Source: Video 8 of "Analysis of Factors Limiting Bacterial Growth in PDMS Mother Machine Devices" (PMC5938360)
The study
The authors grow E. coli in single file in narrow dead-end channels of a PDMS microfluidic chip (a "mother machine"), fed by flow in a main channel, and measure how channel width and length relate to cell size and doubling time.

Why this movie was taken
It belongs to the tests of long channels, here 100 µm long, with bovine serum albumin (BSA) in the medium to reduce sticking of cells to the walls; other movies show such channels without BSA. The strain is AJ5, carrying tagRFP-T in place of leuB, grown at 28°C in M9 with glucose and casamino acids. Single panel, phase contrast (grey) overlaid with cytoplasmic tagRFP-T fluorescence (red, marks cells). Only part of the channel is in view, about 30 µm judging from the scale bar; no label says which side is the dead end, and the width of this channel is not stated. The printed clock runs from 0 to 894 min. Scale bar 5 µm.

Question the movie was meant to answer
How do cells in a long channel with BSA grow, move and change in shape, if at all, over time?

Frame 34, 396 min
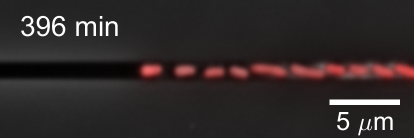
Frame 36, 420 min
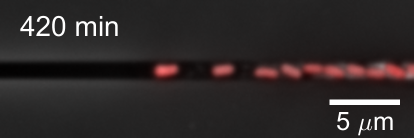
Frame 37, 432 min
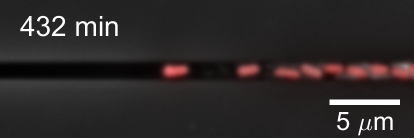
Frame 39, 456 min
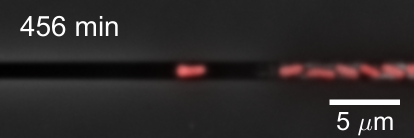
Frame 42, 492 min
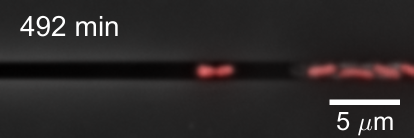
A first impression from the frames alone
Separated cells follow the column without visible contact, then rejoin it: possible elastic tether or transparent matrix. Seen: the border cell moves outward in small, regular steps while its gap to the column widens to about 6 µm. It speeds up when the column surges at 504 min. Its two halves then move about 2.9 µm by 516 min while the column moves about 0.5 µm, and they rejoin by 540 min. Faint granular material lies in the gap around 420–432 min, and a non-fluorescent cap trails the old sister. Inference: a weak strand or gel (extracellular polymer, DNA from a lysed cell, or aggregated BSA) could transmit pull, stretch and then recoil. A tether would also let fluid leak inward past the moving cell, so no fluid source in the closed end is needed. Bulk flow, suction and motility remain alternatives, and no strand is resolved.

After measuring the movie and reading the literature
Stray cells rejoin column beside shifting protein plug
In one movie of one channel, a bacterium left several micrometres behind the column crept outward at a steady pace and then jumped and rejoined it; the steady pace gives no sign of a stretched strand pulling it, and what does move it was not tested.

The observation holds, for one cell in one movie. After the blocked column loosens, the innermost cell is left alone and creeps outward. From 396 to 492 min its centre advances 0.54-0.68 µm in 8 of 8 intervals of 12 min, while the gap to the next fluorescent cell grows from 1.1 to 5.6 µm. At 504 min the column end jumps 2.7 µm and the gap reaches 6.4 µm; next the dividing pair moves about 3 µm while the column moves 0.5 µm, and by 540 min they meet. Drift, repeats and background change do not explain it.

The decisive tests of a tether (DNase, stains, tracers, fast imaging) cannot be run here. What can be tested speaks against it in the slow phase: a spring should pull harder as it lengthens and a viscous thread harder when it lengthens faster, yet speed follows neither (r = 0.15 with gap; -0.18 between cell and column steps). With eight intervals and unknown wall friction this is not final. Adding the surge interval raises the step correlation to 0.72, so a link acting only there stays possible. The granules move at about the column's speed and end up at its cap, more like carried debris than a strand joining both.

The first reader could not know that the black lumen is albumin, which the authors say accumulates because water is lost into the PDMS. Beside the border its grey rises from 1-2 to 21.5 as cells move out and returns to 1.6 when they grow back (r = 0.83, steps 0.77). That this is dilution is my inference. Several measurements go against a simple swelling plug: no step-by-step link within the slow phase (r about 0.08, by hand), lightening during inward movement at frames 28-32, slight darkening at x = 90-105 over frames 37-42, almost no change deep in view during the surge, and a darker lumen on return at the same position.

Other movies: 1 of 5 shows separated cells drifting outward without a visible plug. In Video 3 the innermost cell's rear goes from 44 to 121 px, about 4.8 µm in about 210 min; its channel is narrower, and the authors suggest wall squeezing. Videos 4 and 5, without BSA, show gaps opening at release.

I favour release-driven flow (about 45%), cause untested. The isolated cell is already printed, uncommented, in Supplementary Figure 5A. This is a modest new case of a known kind.

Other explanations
1. Elastic or viscous tether (about 10%). For: step r becomes 0.72 with the surge interval, and the pair catches up after the jump. Against: 8 of 8 slow-phase intervals keep 0.54-0.68 µm per 12 min while the gap grows 5-fold and its growth falls from about 1.2 µm per frame to zero. Changing wall friction could hide a pull; no strand is resolved; DNase or staining cannot be done here.
2. Continuous albumin gel that stretches and recoils (about 20%). For: the plug is real and the gap is intermediate grey, 5-14. Against: granules separate from the border cell; halo or dissolved BSA could give the same grey.
3. Wall squeezing (about 15%). For: the authors propose it for 0.6-0.7 µm channels and Video 3 shows drift. Against: lumen width stays within 0.6 px, measured at x = 60-100 only, not around the cell.
4. Swimming (about 5%): slow one-way motion for 100 min; motility not tested.
5. Artefact (about 5%): checks speak against drift, repeats and background change.

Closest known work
PMC5938360 (source, opened) is the nearest: same plug, same release, same isolated cell in print, and Video 3 of separated cells moving out. Left as new: the timing of the creep, jump and rejoining, and the lightening and darkening of the plug, in one channel.
PMC7214458 (opened, passages only): E. coli swimming in narrow channels; same confinement, but active motility.
PMC4471898 (not opened, abstract): E. coli form under reversible compression; no plug or lagging cell.
PMC4070908 (not opened, abstract): strands in staphylococcal aggregates; no pull measured.
Randall and Doyle 2005: known only as cited by the source; not found by search.

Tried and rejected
First phase profiles used the wrong rows (channel wall); repeated at rows 67-74. Video 3 positions in a check used wrong rows and a check too high a threshold; a check replaces both. Width narrowing as driver: no matching change. Lightening as cell-halo distance alone: the same-position comparison speaks against it. Drift and duplicates: checks. Correction to my first version: there were nine literature searches, none of which returned a report of a tethered lagging cell in a dead-end channel; the Video 3 span is about 210 min, not 230; and the surge does not lighten the whole visible lumen. Not run: stains, DNase, motility, tracers.

